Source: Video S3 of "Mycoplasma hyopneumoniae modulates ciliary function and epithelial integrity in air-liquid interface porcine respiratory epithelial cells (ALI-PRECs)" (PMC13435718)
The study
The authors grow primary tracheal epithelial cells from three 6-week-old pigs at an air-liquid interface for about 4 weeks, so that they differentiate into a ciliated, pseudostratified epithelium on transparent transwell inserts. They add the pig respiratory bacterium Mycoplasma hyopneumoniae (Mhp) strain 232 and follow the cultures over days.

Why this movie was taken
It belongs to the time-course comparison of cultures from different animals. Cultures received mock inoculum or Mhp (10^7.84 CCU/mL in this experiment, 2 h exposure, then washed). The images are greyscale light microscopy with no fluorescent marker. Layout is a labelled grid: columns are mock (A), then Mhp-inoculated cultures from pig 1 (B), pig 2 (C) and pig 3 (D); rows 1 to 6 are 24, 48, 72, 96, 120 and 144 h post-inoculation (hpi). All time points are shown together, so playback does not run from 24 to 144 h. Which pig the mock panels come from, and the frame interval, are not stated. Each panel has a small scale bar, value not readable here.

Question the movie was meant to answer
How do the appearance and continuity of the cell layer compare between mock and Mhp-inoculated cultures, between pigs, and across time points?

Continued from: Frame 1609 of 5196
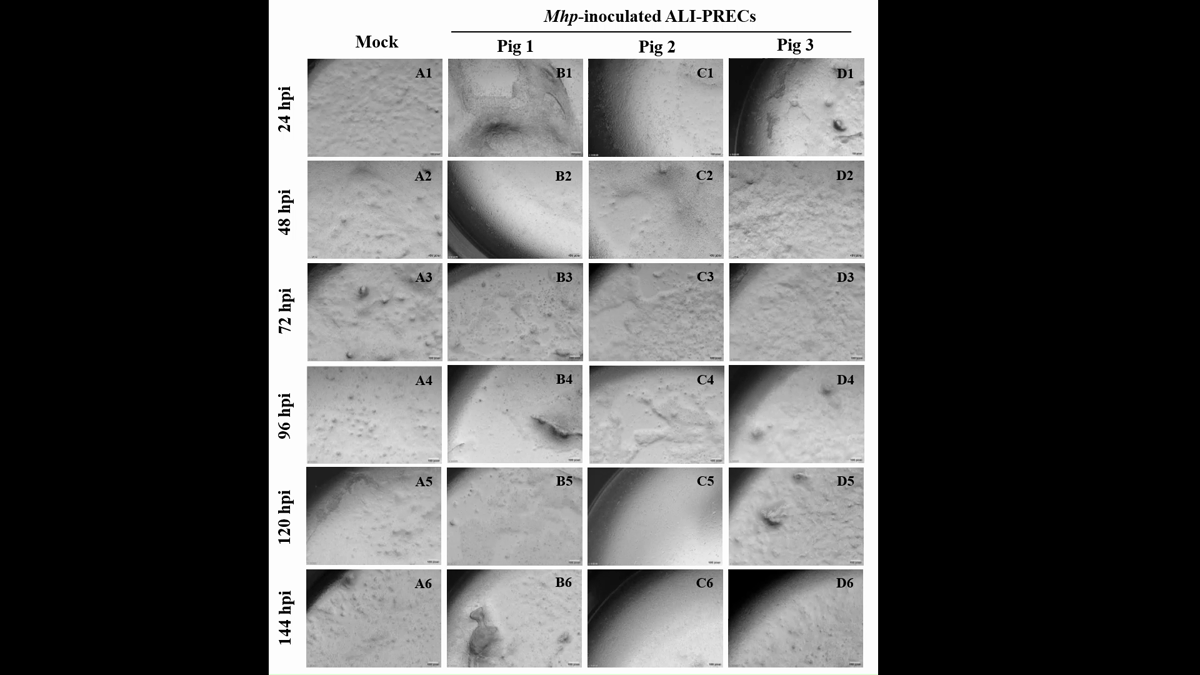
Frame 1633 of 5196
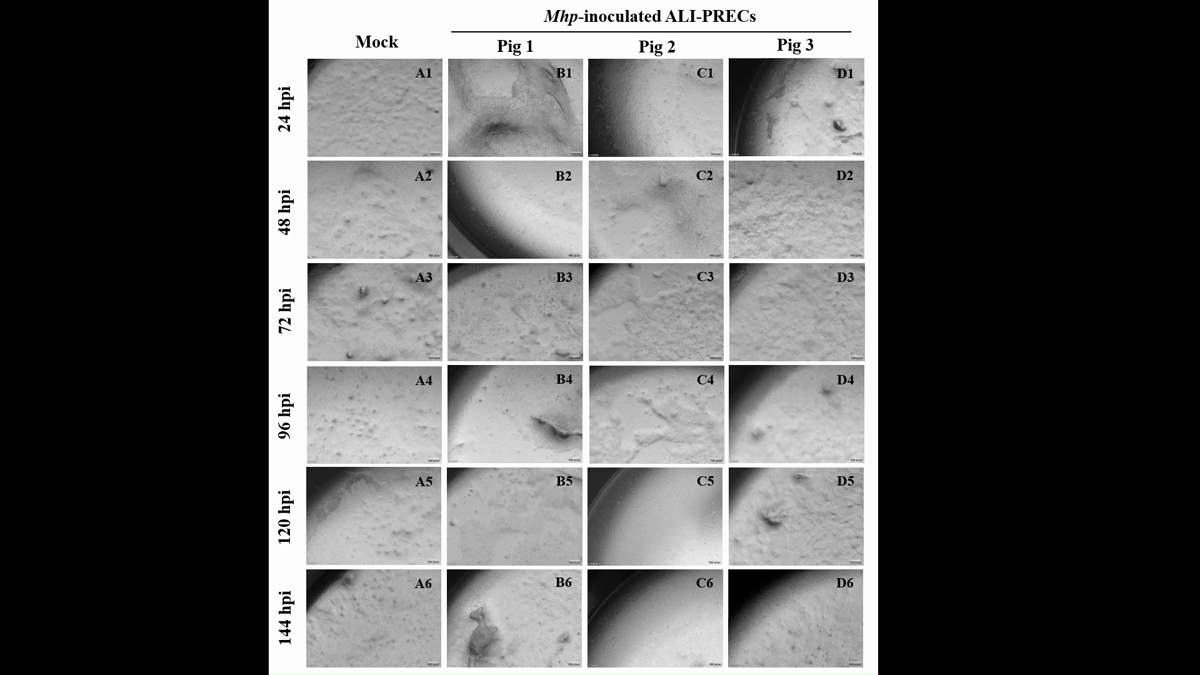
No cell layer visibly changed here: the pig 2 view at 48 hpi slides slightly across the same culture and the mock view shifts a little, while the pig 1 and pig 3 fields are almost still.

The pig 2 epithelium shows its puckered point a little more fully, with darker, finely granular tissue spreading from it and curving around a smoother, rounded patch. The joined cells are probably gathered and thickened at the pucker, and tension carried through their junctions could have thinned or opened the layer beside it. That would be a milder form of the gathering seen in pig 1. The smooth patch has a soft border and still carries small bumps, so it may be a flat residual layer rather than bare membrane. A mucus plug or an older growth irregularity could also produce such a pucker, so it is weak evidence of infection damage by itself.

Pig 1's sparse field and the continuous pig 3 and mock sheets leave the comparison at 48 hpi unchanged.

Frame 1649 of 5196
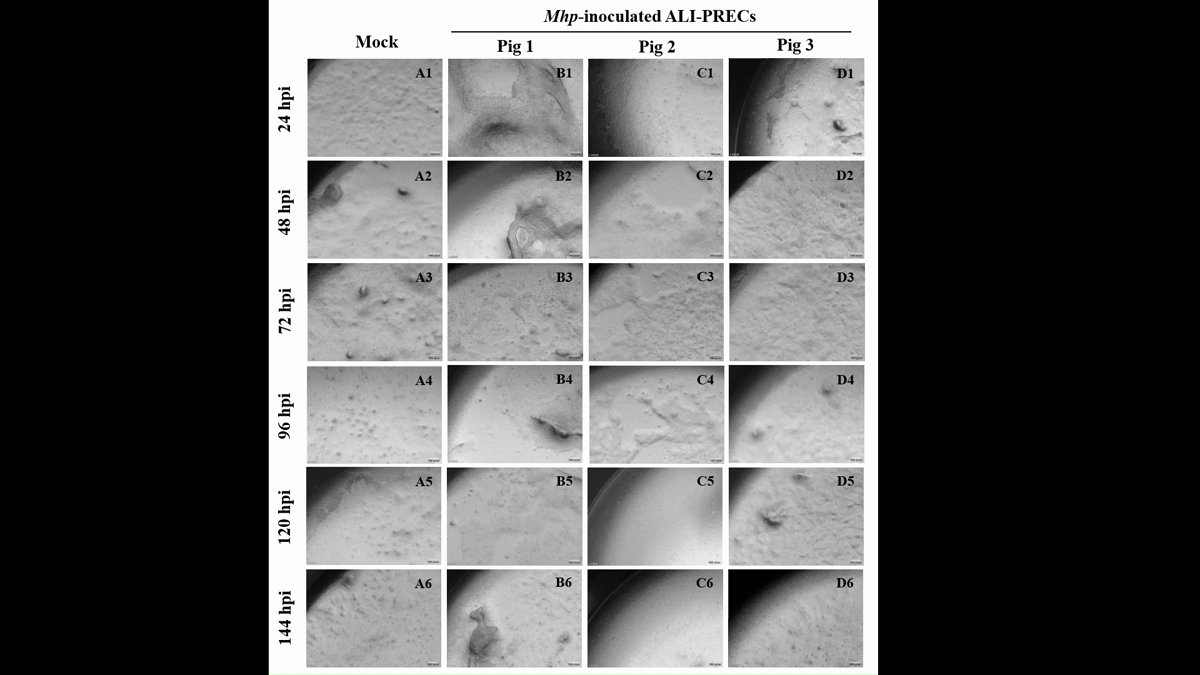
No culture regrew or collapsed here: all four 48 hpi views switch abruptly together to other fields, apparently those that opened this row, so they should not be counted as new, independent evidence.

The pig 1 epithelium therefore includes both the sparse field just surveyed and this crumpled mass, which suggests that at least part of the missing cover was gathered up rather than lost as single cells. Its layered folds surround a pale-bordered oval, probably a hole in the sheet or a curled fold seen end-on, as expected if junctions held while basal attachment failed.

Pig 2 cells border a smooth, scalloped gap yet remain as a bumpy layer around it, so their loss is again regional. The pig 3 sheet continues unbroken to its rim.

The mock sheet is also continuous, but carries a rounded dark mass at the rim and a separate clump, perhaps mucus, shed cells or locally heaped epithelium. A clump alone therefore says little about infection; pig 1 differs by having extensive folding beside nearly bare ground.

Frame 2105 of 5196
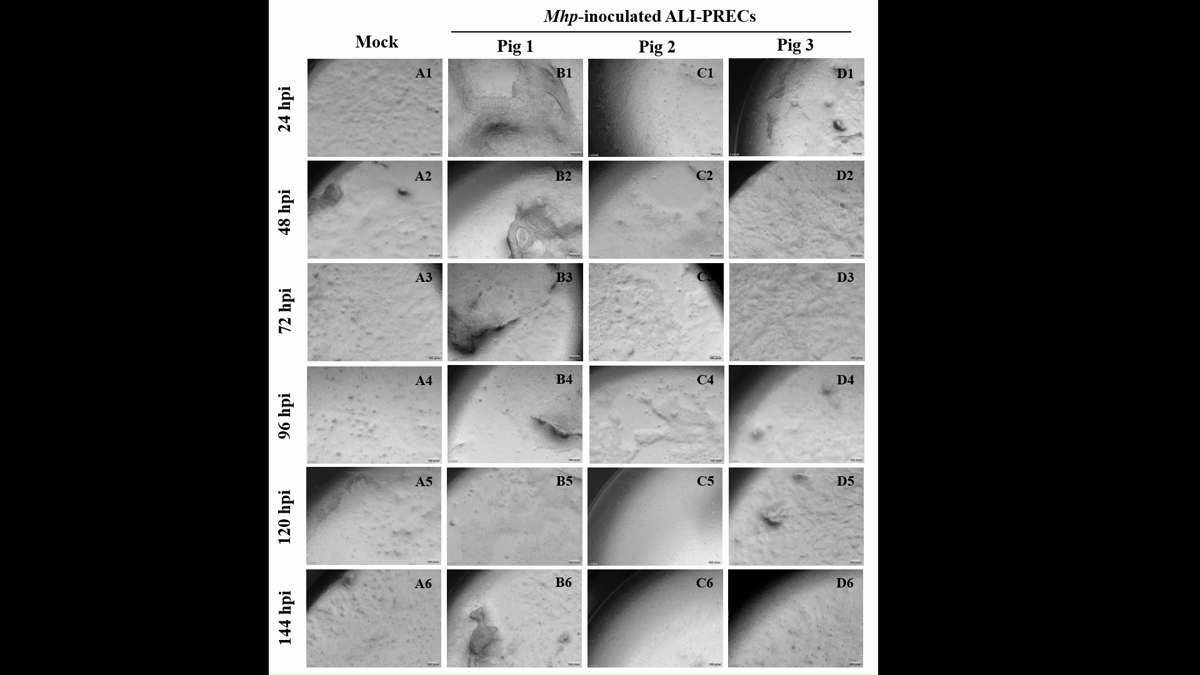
The survey has moved to 72 hpi, and the pig 1 epithelium there also gathers into a thick fold, so its absence from the opening 72 hpi field reflected sampling rather than a milder stage. Across that culture, a speckled layer with small dark flaps gives way to a heavy, creased crest that tapers into a long line running to the rim. Darker, continuous-looking tissue lies on one side and paler, stippled ground on the other. This line is probably a detached sheet margin, rolled up where junctions outlast basal anchorage; the pale side may retain flat residual cells. A fold within covered tissue remains possible.

Pig 2 cells keep a bumpy, connected interior but border smooth, scalloped areas near both stretches of rim viewed. Mock cells reach their rim without such gaps, so an edge effect alone explains these less well. Mock clumps are local, giving way to evenly dimpled tissue, and the pig 3 sheet remains coarse and unbroken.

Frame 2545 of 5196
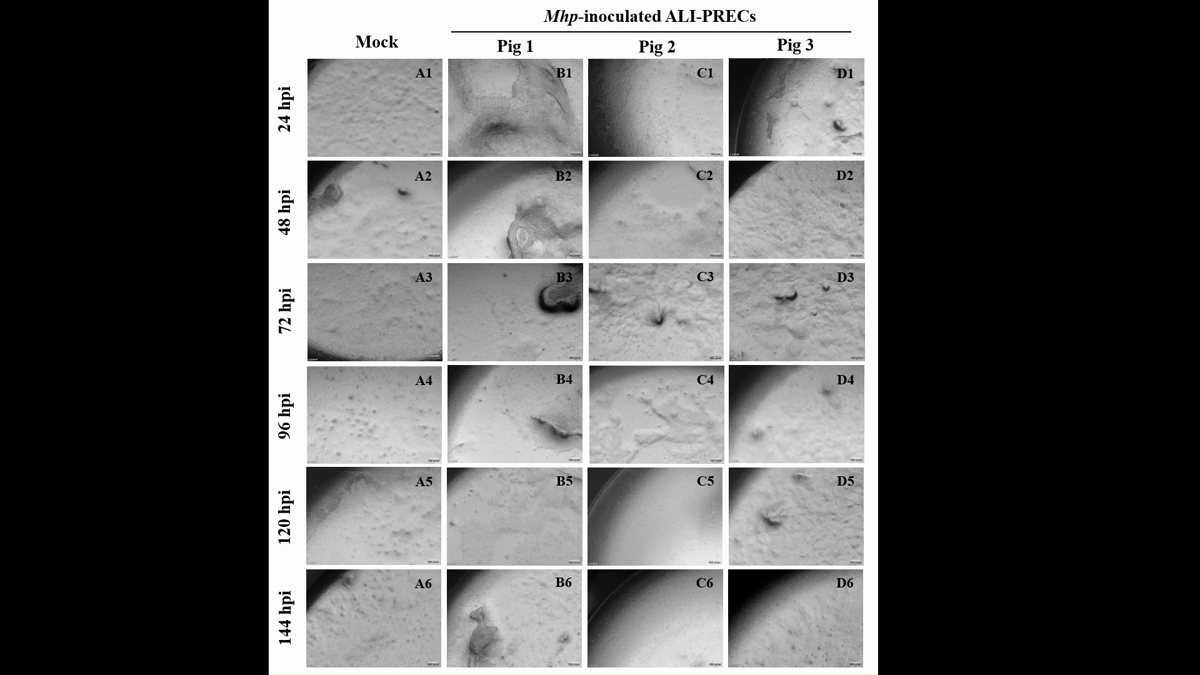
The pig 1 epithelium at 72 hpi seems to fail in two ways: as gathered sheet and as small cell remnants. As the survey moves beyond the heavy crest, the pale ground carries low ripples, then clusters of small round dark bodies near the rim, probably rounded or shed cells. Faintly bordered granular patches among smoother areas suggest that a thin residual layer persists in places, so the pale side of the crest is not uniformly bare. Farther on, a lobe with tissue-like texture has a smooth, very dark, curved border. This is probably a lifted sheet with a rolled edge, although a trapped bubble or fluid meniscus could darken an edge similarly.

Pig 2 cells form a coarse, connected layer along this stretch, with a dark pucker or clump much like the curved clumps on the unbroken pig 3 sheet. Such clumps therefore do not separate the donors, and pig 2 loss remains regional. Mock cells stay continuous and finely dimpled right to the rim.

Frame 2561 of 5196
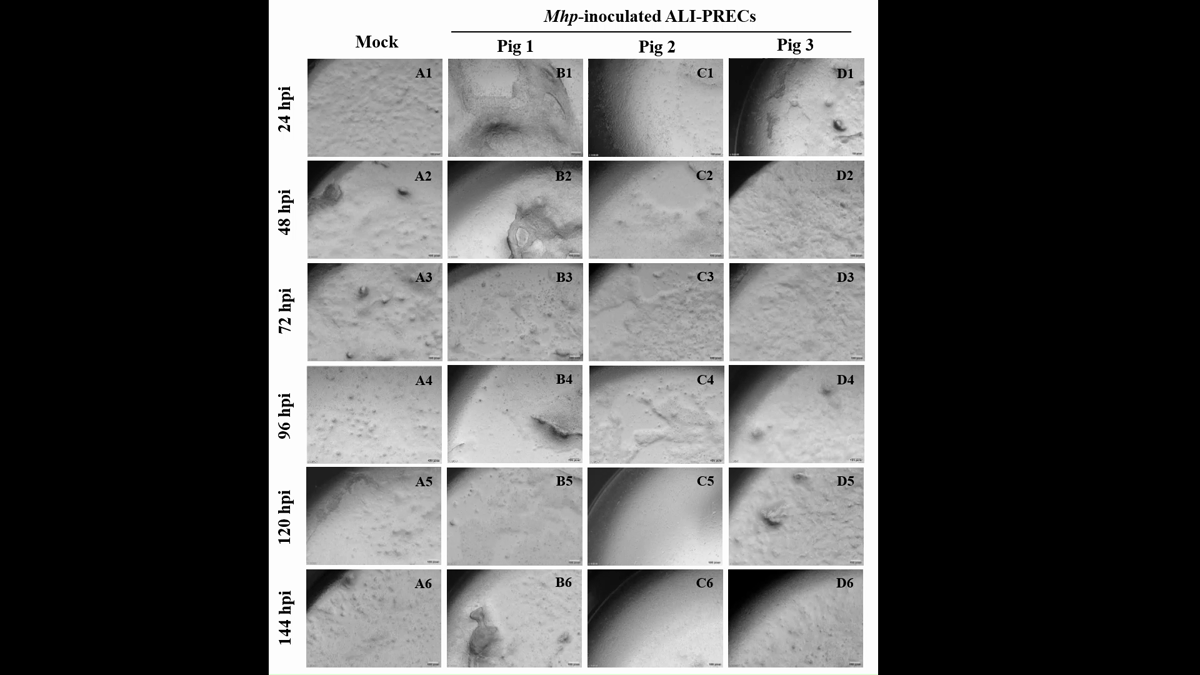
No cell layer healed or broke here: all four 72 hpi views switch abruptly together to other fields, apparently those that opened this row, so they add no independent evidence.

The pig 1 field near the rim shows small, round dark bodies among faintly bordered granular patches and smoother ground. This fits a patchy residual layer with rounded or shed cells, in the same culture as the heavy crest and dark-bordered lobe. Mock cells at 96 hpi also carry many scattered dark spots, so my last note leaned too much on such bodies as a sign of sheet failure; the patchy ground between them is the better sign.

Pig 2 cells form a bumpy sheet interrupted by a smooth, scalloped gap near the rim, while the pig 3 sheet reaches its rim unbroken. Mock cells carry several dark clumps, probably mucus or shed cells, yet stay continuous. At 72 hpi, continuity therefore separates the cultures better than debris does.

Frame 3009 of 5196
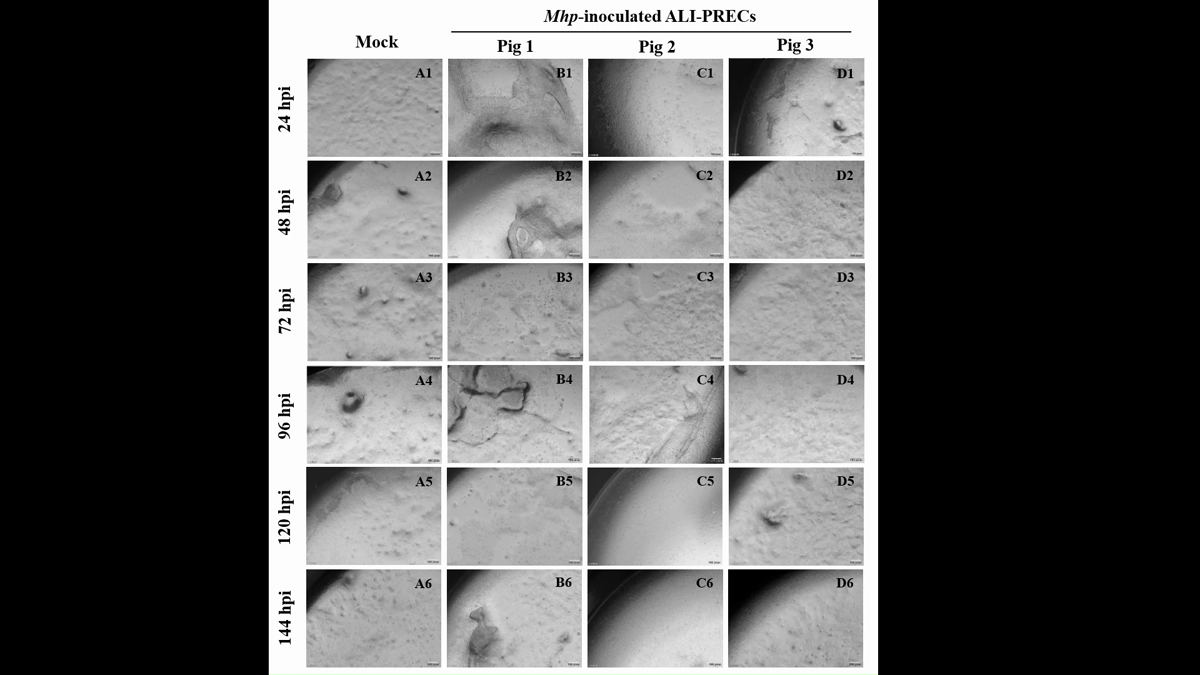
The survey has moved to 96 hpi, where the pig 1 epithelium appears broken or buckled into plates rather than gathered into one heap. Beyond the curled flap, sparse ground with dark bodies leads to angular, tissue-textured pieces with thick dark borders that meet at corners, and a thin line trails away from them. Cells within each piece probably remain joined while its margins lift and roll; a network of folds in one lifted sheet could look similar. Such angular, linked borders would be unusual for a trapped bubble, which modestly favours rolled tissue for the dark-edged lobe at 72 hpi as well.

Pig 2 cells form strands and islands between smooth gaps at first, then a coarse connected layer reaching another part of the rim, where long creases run along the wall. Loss thus remains regional, and the creases may mark local lifting or an edge effect. The pig 3 sheet stays continuous, and so do the mock cells, despite a large ring-shaped clump, probably mucus or shed cells.

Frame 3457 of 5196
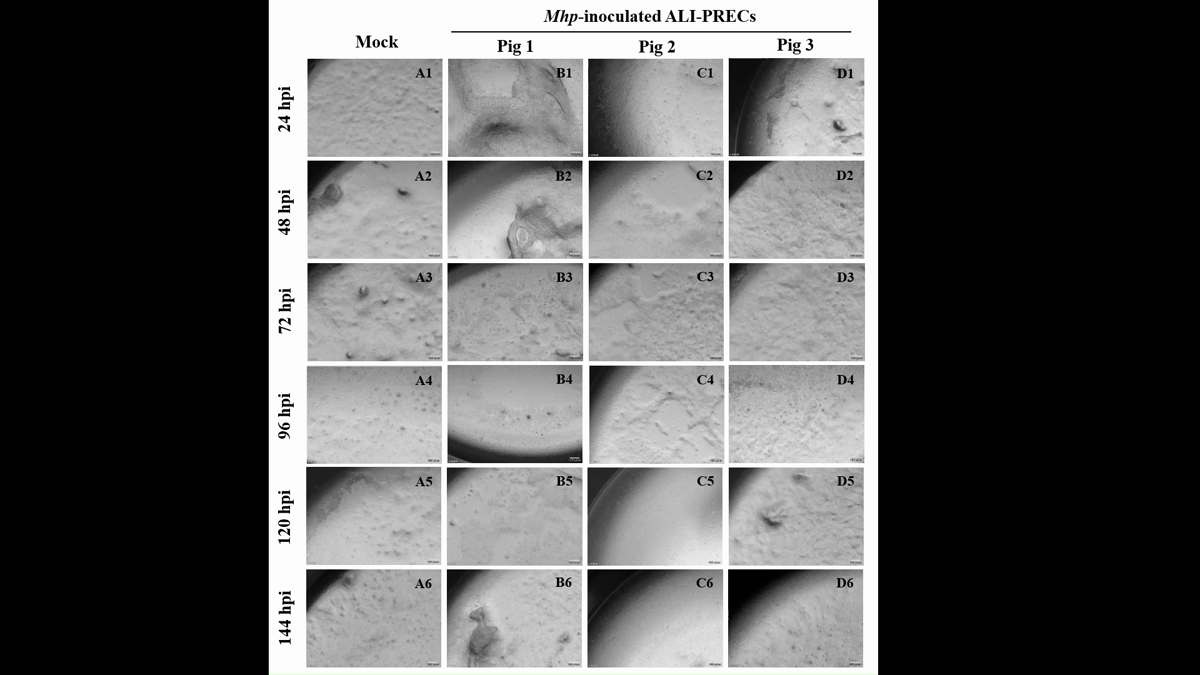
The pig 1 epithelium at 96 hpi survives over much of this stretch only as a thin, patchy layer; this is still a survey of one culture, not loss under way. Beyond the dark-bordered plates, flat granular patches with sharp, ragged margins sit beside smoother ground, and then a nearly featureless field keeps only a narrow speckled band near the rim. Because both textures lie side by side, the granular patches are probably residual cells, perhaps basal cells left when the upper sheet lifted, and the smooth ground is probably bare membrane. Cells spreading back into a gap could look similar.

Pig 2 cells are drawn into raised, branching strands around smooth gaps, as expected if connected cells contract between remaining anchor points. These gaps recur along the survey, so loss is broader here than "regional" implied. A dark looped line with an eye-shaped tip closely resembles the one at 48 hpi, so it is probably the same stray fibre in the same insert rather than a rolled edge. If so, this insert now has a smooth gap near a place where a bumpy layer lay at 48 hpi, which hints at loss over time.

Pig 3 and mock sheets remain continuous, though the mock sheet has a pale crease beside its rim, so slight edge disturbance is not specific to infection.

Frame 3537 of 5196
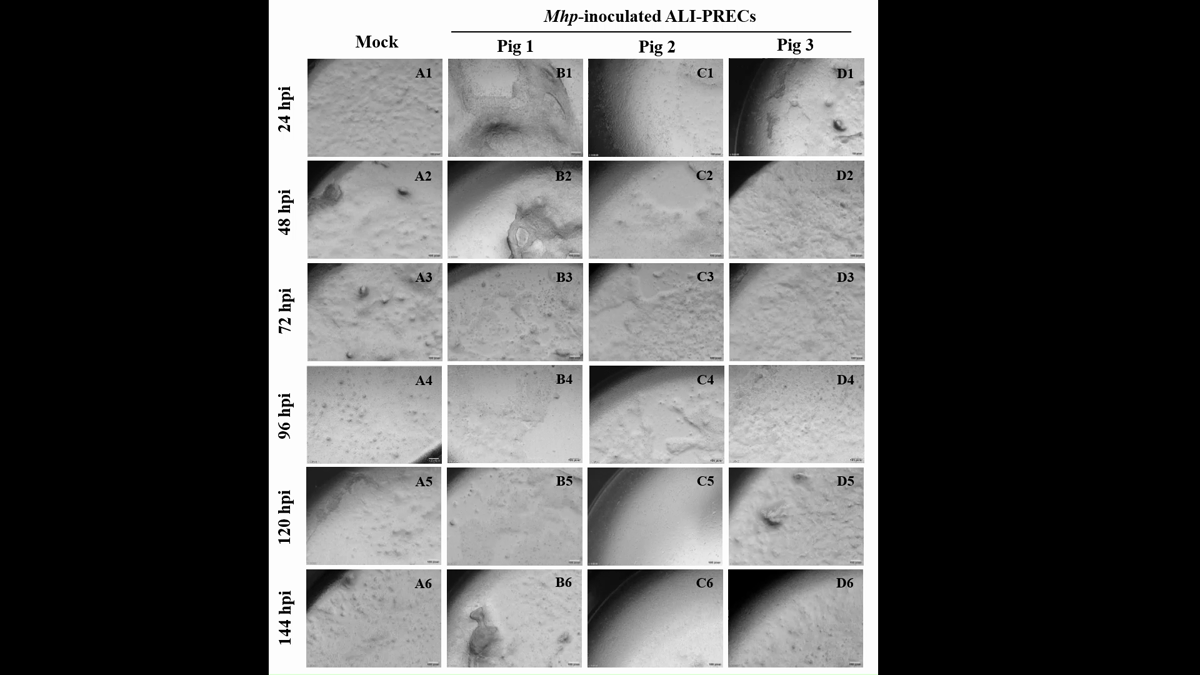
The pig 1 epithelium at 96 hpi still holds on in places as a flat, adherent layer; the survey is crossing the culture, and no gap is opening. The speckled band near the rim leads into a broader granular patch that ends at a sharp, ragged margin against smooth ground. That abrupt step strengthens the reading of the smooth ground as bare membrane. The margin is thin, unlike the thick-bordered plates elsewhere in this culture, so these cells probably kept their basal attachment while tissue beside or above them lifted away. They could be residual basal cells or cells spreading back, which a survey cannot separate.

Pig 2 cells form a branching network with thick nodes, then a stout, blunt-ended ridge with smooth ground beside it near the rim. The same ridge lies in the opening field of this row, where its other end joins broader textured tissue, so it is probably a tongue of remaining sheet between gaps rather than a strand that broke free.

Mock and pig 3 cells remain continuous where the survey reaches their rims. The mock sheet's many dark spots again occur without gaps.

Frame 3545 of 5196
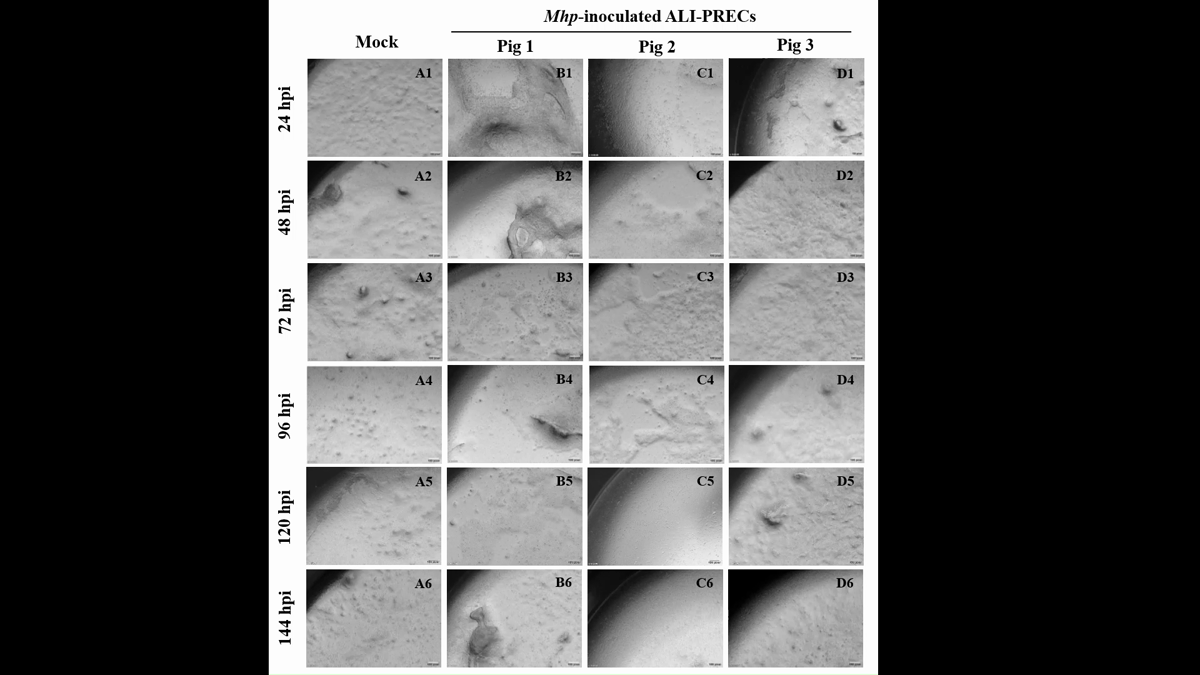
No layer visibly tore or healed here: all four 96 hpi views are back at the fields that opened this row, pig 1 and pig 3 by an abrupt switch, mock and pig 2 by a short shift, so none is independent evidence.

The pig 1 epithelium in this field has a dark, curled crest with finely granular tissue around it, ending at a faint margin against smoother, speckled ground toward the rim. Lifted tissue beside a thin adherent layer fits partial detachment, with junctions holding where basal attachment failed.

Pig 2 cells show the stout, blunt-ended ridge merging with broader textured tissue, with a thin strand nearby and smooth ground between, which supports reading it as a remaining tongue of sheet. Much of the surrounding tissue is still textured, so loss in this culture is extensive but incomplete.

Pig 3 cells look smoother near the rim, around two clumps, but show no sharp-edged gap; a locally thinner layer is possible. The mock sheet stays continuous.

